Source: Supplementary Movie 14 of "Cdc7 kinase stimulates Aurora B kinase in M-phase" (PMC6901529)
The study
The authors ask whether the kinase Cdc7, known for its role in starting DNA replication, also has a role in mitosis and in the spindle assembly checkpoint. They lower Cdc7 with inhibitors or by induced protein degradation and film living cells.

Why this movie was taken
It is one of a set comparing drug-treated cells with and without Cdc7 depletion. The cells are human HCT116 cells, clone #2, whose Cdc7 carries an auxin-inducible degron and mClover tag, so that adding auxin triggers Cdc7 degradation. They were held at G1/S with thymidine, released, and treated about 7.5 h later with 10 nM paclitaxel (a microtubule drug used to engage the checkpoint) plus 0.5 µM auxin. Single greyscale panel that looks like transmitted light; no fluorescence colour is evident. The printed clock, apparently h:min:s, runs from 00:00:00 to 06:24:35 over 40 frames, about 10 min apart if evenly spaced. How clock zero relates to drug addition is not stated. No scale is given.

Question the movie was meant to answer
How do individual Cdc7-depleted cells behave over time in paclitaxel, and how long does each remain in mitosis?

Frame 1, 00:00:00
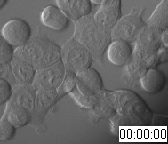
This colony of HCT116 colon carcinoma cells is caught with some cells apparently already in mitosis and many neighbours still in interphase, so release from the thymidine block has left them only partly in step. The flat cells adhere in sheets, with nuclear outlines and nucleoli visible in several, as in the close-up; an intact nucleus means they have not yet entered mitosis. At least four cells stand out as smooth, refractile near-spheres without a visible nucleus, as expected once a cell loosens its adhesions, stiffens its cortex and breaks down its nuclear envelope. Without a chromatin label, rounding is only a proxy for mitosis, and those already round entered at an unknown time.

Normally, unattached or poorly attached kinetochores generate the checkpoint signal that inhibits APC/C-Cdc20, preserving cyclin B and securin until every chromosome is properly attached. Paclitaxel stabilises microtubules and disturbs attachment, so checkpoint-competent cells typically stay round for hours. Here auxin should direct degron-tagged Cdc7 to the proteasome, though this image cannot show how much remains. If Cdc7 supports the checkpoint, depleted cells should flatten early despite paclitaxel; if not, they should stay round. The time each cell spends round is therefore the readout, to be judged against the Cdc7-replete movie.

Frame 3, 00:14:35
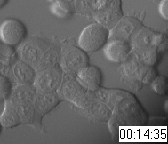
A flat cell in the upper colony enters mitosis here: it begins drawing in its margins, then leaves its neighbours as a smooth sphere within the last ten minutes. Cdk1-driven adhesion loss and cortical myosin tension probably power this. With its entry observed, this cell gives a timed starting point for measuring mitosis in paclitaxel.

Other cells leave the round state. Within five minutes the sphere at the top of the colony becomes a long, ragged, notched body, and the sphere on the right is replaced by two smaller, rough-surfaced ones. Both suggest anaphase and cytokinesis with cortical blebbing, though fragmentation or a focus change cannot be excluded. The right-hand sphere's round neighbour is becoming angular, and two small round cells at the lower left have spread, probably daughters re-adhering. The round cell at the left edge of the colony persists.

These early exits would fit a weakened checkpoint, but their entry times are unknown and paclitaxel may have acted only briefly, so they cannot yet implicate Cdc7.

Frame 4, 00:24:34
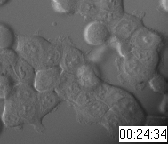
The colony is still sending cells into mitosis while others leave it. In the left-hand sheet, a cell that ten minutes ago lay flat with a visible nucleus and nucleoli now has a smooth interior and sharp, drawn-in margins. Its nuclear envelope has probably broken down as Cdk1 activity rises and its cortex tightens, giving a second timed entry.

The upper cell whose entry was timed earlier stays spherical and has a smaller, more circular outline, probably because it is still finishing rounding. Ten minutes or so of roundness is normal even without paclitaxel, so it says nothing yet about the checkpoint.

Its round neighbour no longer has a spherical outline. A narrow ridge at the sheet edge and a blurred, elongated body in the gap now lie nearby; exit with re-spreading, division or displacement out of focus are all possible. The rounded cell at the centre of the colony has a smaller, rougher outline but still stands well above its flat neighbours. It has not re-adhered, and because it was already raised when filming began, its entry was not seen.

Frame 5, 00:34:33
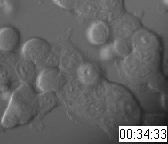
More of the left-hand sheet is committing to mitosis, as expected for a thymidine-released population reaching G2/M together. The cell above the last timed entry lay flat ten minutes ago and has now pulled its upper margin into a smooth, refractile dome, a third timed entry. The earlier entrant beside it has exchanged its angular outline for a curved one as cortical tension builds. At the lower left, a broad cell has retracted its spread edge into a straight, steep margin; it may be following, but retraction alone is not proof.

The upper timed cell stays round after at least 20 minutes, as does the cell at the left edge. That is still within a normal mitosis, so checkpoint strength remains untested.

The two rough bodies on the right have largely flattened, strengthening the case for division and re-adhesion. Where the ridge stood, a smooth, compact cell now sits against its neighbours, with a blurred, rounder body beside it. They could be daughters, but I cannot trace a cleavage.

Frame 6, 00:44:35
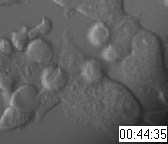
The cell at the left edge of the colony leaves the round state here, and does so abnormally. Its smooth sphere is gone, and within ten minutes a rough body at that site, a lobed one beside it and an elongated, constricted one farther out have appeared. Paclitaxel at this dose can make spindles multipolar, so a multi-way cleavage with cortical blebbing is plausible. Death with fragmentation, or arrival of loose cells, would look similar. It was round for at least 35 minutes, but its entry was unseen, so this is not a measured mitosis.

Entry continues: the third timed cell has drawn into a more compact sphere, and a smooth sphere has risen from the broad lower-left cell, giving a fourth entry. A nucleated-looking neighbour stays beside it, so that "cell" was probably two.

The second timed cell now shows a cleft after about 20 minutes, either early furrowing or a neighbour's overlapping edge. The upper timed cell remains round at roughly 30 minutes.

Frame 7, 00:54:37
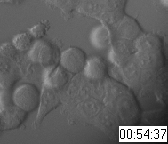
Mitotic entry continues, and a fifth timed cell joins. The flat, wedge-shaped cell between the left-hand sheet and the colony centre has drawn in its pointed margin and become a smooth sphere within ten minutes, as expected when Cdk1 activity dismantles adhesions and the cortex contracts. The fourth entrant has tightened into a nearly perfect sphere. The central cell, raised throughout and recently rough-surfaced, is smoother and more domed; it may have been in mitosis all along.

The bodies at the colony's left edge have become compact and granular, with small vesicle-like protrusions on the outermost. That surface fits either vigorous blebbing after an abnormal division or early apoptosis; re-spreading would favour the former.

The second timed cell keeps its cleft at about 30 minutes without clearly separating, while a crease now crosses the third; either could be furrowing or cell overlap. The upper timed cell remains round at about 40 minutes, still too short to demonstrate arrest.

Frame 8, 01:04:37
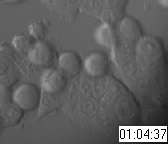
The colony keeps feeding cells into mitosis. In the upper-right sheet, a cell that lay flat ten minutes ago has pulled up into a smooth oval dome, a sixth timed entry, while its neighbour still shows a nucleus and nucleolus and so remains in interphase. The fifth entrant has become a smaller, tighter sphere. The central cell, raised since filming began, is now fully spherical; without a chromatin label I cannot tell whether it is only now completing entry or has been in mitosis throughout.

The cleft in the second timed cell and the crease in the third have gone, leaving single rounded bodies rather than separated daughters. Cell overlap is therefore likelier than furrowing, though a furrow that regressed is possible. Both look rougher, so they need watching for exit.

The colony-edge bodies stay compact with vesicle-like blebs and have not re-spread, which leans toward apoptosis without proving it. The fourth entrant remains spherical; the upper timed cell, at about 50 minutes, looks less circular but has not clearly flattened. No prolonged arrest or premature exit is established yet.

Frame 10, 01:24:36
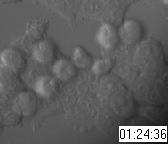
The central cell appears to divide, the clearest exit so far. It was still a smooth sphere ten minutes ago, and two smaller bodies now flank its former position, as expected after anaphase and furrowing. It had been a smooth sphere for only 20 to 30 minutes, but it stood raised above its neighbours for the whole preceding 75 minutes with its entry unseen. Its mitosis may therefore have been short or well over an hour, and it cannot show that the checkpoint let it through early.

Other cells stay in mitosis: the upper timed cell is oval but still raised at about 70 minutes. The second timed cell, at about 60, has a cleft again and a rough body beside it, so it may be dividing. The third to sixth remain rounded.

A flat cell at the far left of the sheet rises into a dome and then a sphere, a seventh timed entry. One of the blebbed colony-edge bodies has flattened and the other is lower, so my lean toward apoptosis there is weakened in favour of post-mitotic re-spreading.

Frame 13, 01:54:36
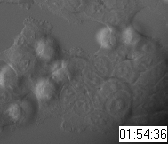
Most rounded cells are still held in mitosis. The first, second and third entrants remain raised at roughly 100, 90 and 80 minutes, which suggests that checkpoint delay persists in them; the second's cleft has gone again, so it has not divided. The central cell's two products flatten into the sheet, and nuclear outlines appear where they spread, supporting true division with nuclear reassembly.

Creases now cross several domes, but none gives clearly separated daughters. The sixth entrant's crease runs on into the sheet margin, its main dome stays raised, and the nucleated cell beside it was already there before it rounded, so an overlapping neighbour is likelier than cleavage. The fourth is divided by a crease into two unequal parts, where a neighbour rising beside it could mimic cleavage. The fifth becomes lobed and rough. The seventh flattens within about 20 to 30 minutes without a traceable furrow: slippage is possible, but so is transient doming, and the cell below it has rounded.

At the top edge of the view, a steep curved margin appears above a flat part of the sheet, perhaps another cell rounding up. The colony-edge bodies have spread with ruffled margins, making my apoptosis suggestion unlikely.

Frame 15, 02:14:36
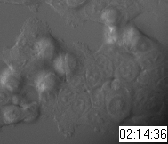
The first timed entrant finally leaves mitosis. It stays one smooth sphere for about 110 minutes, then within ten minutes is replaced by two smaller bodies in line, as expected once APC/C-Cdc20 triggers anaphase and the furrow closes. Its delay well exceeds a typical undrugged mitosis, so some checkpoint restraint probably survived, though it did not last. The lower body is itself creased, so a multipolar split is possible.

The fourth entrant's group blebs violently on one side about 80 minutes after rounding, then smooths within ten minutes into two closely pressed bodies, with a small third above. Such brief blebbing favours mitotic exit with irregular cytokinesis over apoptosis, though the neighbour may still contribute one body. The fifth entrant's lobes resolve into two smooth halves across a straight boundary, either daughters or overlap.

The sixth entrant remains one raised dome about 70 minutes after rounding, beside its interphase neighbour. The second and third remain raised at about 110 and 100 minutes but look lower and rougher. At the top edge the curved margin gains relief, so a cell there is probably entering mitosis, mostly outside the view.

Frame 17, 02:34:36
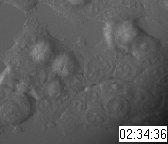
Mitotic exit dominates this interval, again after very different delays. The second entrant finally exits about two hours after rounding: within ten minutes its dome collapses into several ruffled, low bodies, and by the end one smaller, smoother mound remains beside flattened cytoplasm. An irregular or multipolar cleavage is plausible, though slippage with blebbing could look similar. The far-left cell, round for no more than about an hour, breaks into rough bodies simultaneously and then largely flattens. This spread suggests that checkpoint delay differs from cell to cell.

The fourth entrant's two bodies lose their boundary and spread as one broad outline around a large nucleus with nucleoli. Furrow regression could have left a polyploid cell, but a nucleated neighbour already lay at that spot before the fourth changed shape, so the nucleus may belong to that neighbour, with a daughter spread over it.

The first entrant's upper product flattens, while its lower one thins to a ridge. The third remains raised but lower at about 120 minutes, and the creased fifth and the single-domed sixth also stay raised, at about 100 and 90 minutes.

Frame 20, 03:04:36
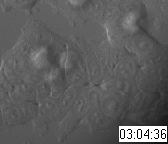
The colony is largely back in interphase and closing up again: cells that left mitosis re-adhere and regain nuclei. The fourth entrant's broad body sinks into the left-hand sheet, where nuclei with nucleoli now show among close-fitting borders, so Cdk1 activity has probably fallen enough for envelopes and adhesions to rebuild. The second entrant's remaining mound flattens within ten minutes into a smooth outline.

The fifth entrant now appears to divide, a little over two hours after rounding. It was still one creased dome ten minutes ago; by the end its dome has shrunk and a second raised body stands below it, where the sheet had been flat. Paired bodies appearing as the parent shrinks fit anaphase and cytokinesis, so the straight line across it earlier was probably a neighbour's overlapping edge. A new rounding beside it cannot be excluded.

The third entrant is still raised at about 150 minutes and newly ridged at the end. That suggests prolonged checkpoint delay, though cleavage or slippage without re-spreading is possible. The sixth also stays a compact dome, two hours after rounding, and drifts toward the sheet margin. Delays remain strikingly uneven.

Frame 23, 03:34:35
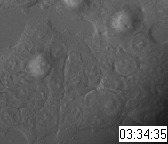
Return to interphase is nearly complete, leaving only a few raised bodies among flat cells. The fifth entrant's two probable daughters sink into the sheet within ten minutes of separating, as expected when adhesion returns after cytokinesis. Nuclear outlines with nucleoli show around that site by the end, so nuclear reassembly there is likely, although I cannot say which nuclei belong to which cell.

The third entrant remains raised about three hours after rounding. It has lost its ridge and become more compact without separating, which weakens cleavage and favours persistent checkpoint arrest, though a slipped cell that never re-adhered would look similar. The sixth, still one compact dome at about two and a half hours, moves inward and broadens beside a transient fold. The cell at the top edge of the view is now strongly raised and has stayed so for more than an hour and a half, so it too may be delayed.

Exited cells advance into the gaps at the lower and right margins, consistent with restored adhesion and protrusion. One right-hand cell shows a large rounded contour; a large nucleus or early retraction could explain it.

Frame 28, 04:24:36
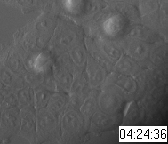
The colony now behaves as an interphase epithelium. Cells spread into the cleft between the left-hand and upper-right sheets, narrowing it gradually until their margins meet in a seam by the end, while the small right-hand gap also closes. Rebuilt adhesions and actin-driven protrusion probably power this. Nuclei with nucleoli are visible in most cells, and I see no clear new mitotic entry.

The right-hand cell with the large rounded contour keeps nucleolus-like spots inside; its border lifts briefly and then flattens, so retraction into mitosis is unlikely. Below it, a much larger round outline persists in a flat cell. It has been recognisable there since early in the movie, so it is probably an enlarged interphase nucleus that no division seen here produced. A steep margin appears beside it at the end and may be equally transient.

The third entrant stays raised at about 230 minutes, but has become creased with a small bleb. Late cleavage, slippage without re-spreading or early death could explain this. The sixth becomes rounder and smoother at about 200 minutes, and the top-edge cell stays raised, so three cells now show long delays, although roundness alone does not prove continuous mitosis.

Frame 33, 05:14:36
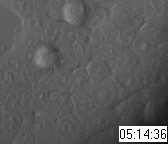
The sixth entrant, the raised cell in the upper-right sheet, finally divides about three and a half hours after rounding. Its single dome becomes two lobes within ten minutes, the lobes separate in the next ten, and both flatten over the following half hour. That sequence fits anaphase, cytokinesis and re-adhesion as Cdk1 activity falls. Its dome stayed raised without a break from rounding to cleavage, so this is the longest delay seen here to end in division. It suggests that some cells can still sustain a checkpoint delay for hours.

The third entrant loses its small bleb but stays raised and creased at about 280 minutes, so late cleavage is less likely; arrest or failed re-adhesion remains. The smooth, round cell at the top edge comes further into view, more than three hours after its margin first rose.

The steep margin at lower right softens into an oblique seam, consistent with neighbours rearranging rather than entering mitosis. The large round outline beside it persists.

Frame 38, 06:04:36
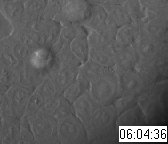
The colony stays in interphase, apart from two cells that remain raised. The third entrant has not re-adhered about 5.5 hours after rounding. It broadens briefly, then tightens into a smaller, rounder body with a granular surface and no lasting crease, so it shows no cleavage. Continued checkpoint arrest would fit, but so would slippage without re-spreading or early death. The granular surface leans slightly toward a failing cell, though without a chromatin or cyclin B marker this roundness cannot be counted as mitosis.

The round cell at the top becomes broader and less sharply relieved over the last half hour, about four hours after it rose. It may be starting to flatten, or rising out of focus; no furrow is visible.

Elsewhere, the sheet advances into the gap at its upper left edge and neighbours shift their shared borders, as expected of cells with working adhesions and protrusions. The large round outline persists inside a flat cell, which favours an enlarged interphase nucleus, possibly polyploid. That cell has stayed flat since early in the movie, so no division seen here made it so.

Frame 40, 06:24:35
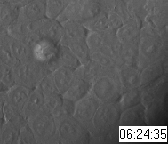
Another cell completes its return to the sheet. The top cell, already losing height, keeps flattening over these twenty minutes and ends broad with angular borders, so flattening explains its earlier blurring better than drifting out of focus. It had stood raised for about four hours. I see no furrow, which would fit mitotic slippage, but part of the cell lay outside the view for much of that time.

The third entrant remains the only clearly raised cell, nearly six hours after rounding. Its surface turns coarser and lumpy without dividing or re-spreading, strengthening the case for a failing cell over clean mitotic arrest, though death is not proven. Neighbours have closed the upper-left gap, and the large round outline persists.

The followed cells left the round state after delays from roughly 80 minutes to about four hours, some through apparently abnormal exits, while the third never did. Such delays show that paclitaxel still holds many of these cells, for very unequal times. Whether the shorter ones reflect a weakened checkpoint can be judged only against many Cdc7-replete cells in the same paclitaxel.

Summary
Kinetochores lacking proper attachment restrain APC/C-Cdc20, preserving cyclin B and keeping a cell in mitosis. Paclitaxel disturbs attachment, so time spent rounded is a proxy for checkpoint delay. Auxin should be degrading Cdc7, but this movie shows neither Cdc7 nor chromatin.

Some HCT116 cells were already round at 00:00, and two of them left that state within five minutes. Between about 00:15 and 01:25, seven more rounded up, and a cell at the top edge followed at about 01:54, consistent with partly synchronous entry after thymidine release. Exits were uneven. The central cell divided by 01:24, having been raised since the start; the fourth entrant blebbed and left at about 02:04, the first at 02:14, the second at about 02:24 and the fifth at about 03:04. Several exits involved blebbing or irregular lobes, plausibly faulty cleavage of disturbed spindles.

By about 03:30 most cells had flattened again, with nuclei and nucleoli visible, as expected when Cdk1 activity falls. The sixth entrant divided only at 04:34, and the top-edge cell flattened without a visible furrow by 06:24. Spreading cells closed most gaps in the sheet, leaving the third entrant raised.

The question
Partly answered. Round times varied widely: about 80 minutes for the fourth entrant, 110 for the first, 120 for the second, about 130 for the fifth, 210 for the sixth and about 240 for the top-edge cell. The third stayed raised for nearly six hours, but its late granular surface means this may not all be mitosis. The central cell's entry was unseen, so it gives no duration, and the seventh's brief rounding may not have been mitosis. Frames 00:44 to 03:04 show most entries and exits; 04:34 shows the late division.

In the companion movie of auxin without paclitaxel, two cells that could be timed divided 20 to 30 minutes after rounding, so paclitaxel clearly delays Cdc7-depleted cells. In paclitaxel without auxin, one cell broke into several bodies about 80 minutes after rounding, while another stayed raised for about five hours. These single fields therefore overlap. A modest shortening by Cdc7 loss could be hidden and needs many scored cells; nothing here proves or excludes it.

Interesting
Neighbouring cells in the same drug differed at least threefold in delay. Residual Cdc7, paclitaxel exposure before entry, or spindle geometry could vary between cells. Such spread need not involve Cdc7: clonal cells held by other antimitotics also differ widely, attributed partly to varying cyclin B1 loss [PMC3006339]. I am confident of the spread, not its cause. Filming mClover-Cdc7 with labelled histone and cyclin B would link remaining Cdc7 to each duration.

Some exits produced several blebbing bodies that later spread. At the colony edge (00:44), apparent fragments re-spread by 01:54, which argues against apoptosis and suggests multipolar cleavage. In breast cancer lines, low-nanomolar paclitaxel makes spindles multipolar without large mitotic arrest [PMC10602348], so exit after an hour or two need not mean a failed checkpoint. Confidence is moderate, because overlap hides lineages. Labelled tubulin and chromatin would show spindle poles and segregation; a caspase reporter would test death.

The top-edge cell stayed raised for about four hours and then flattened without a visible furrow, which may be slippage into a tetraploid interphase. Confidence is low, as part of it lay outside the view. The very large nucleus at lower right cannot be used as evidence for this: it was recognisable in a flat cell from about 01:14, so no exit seen here produced it. Labelled histone with DNA-content measurement would decide.

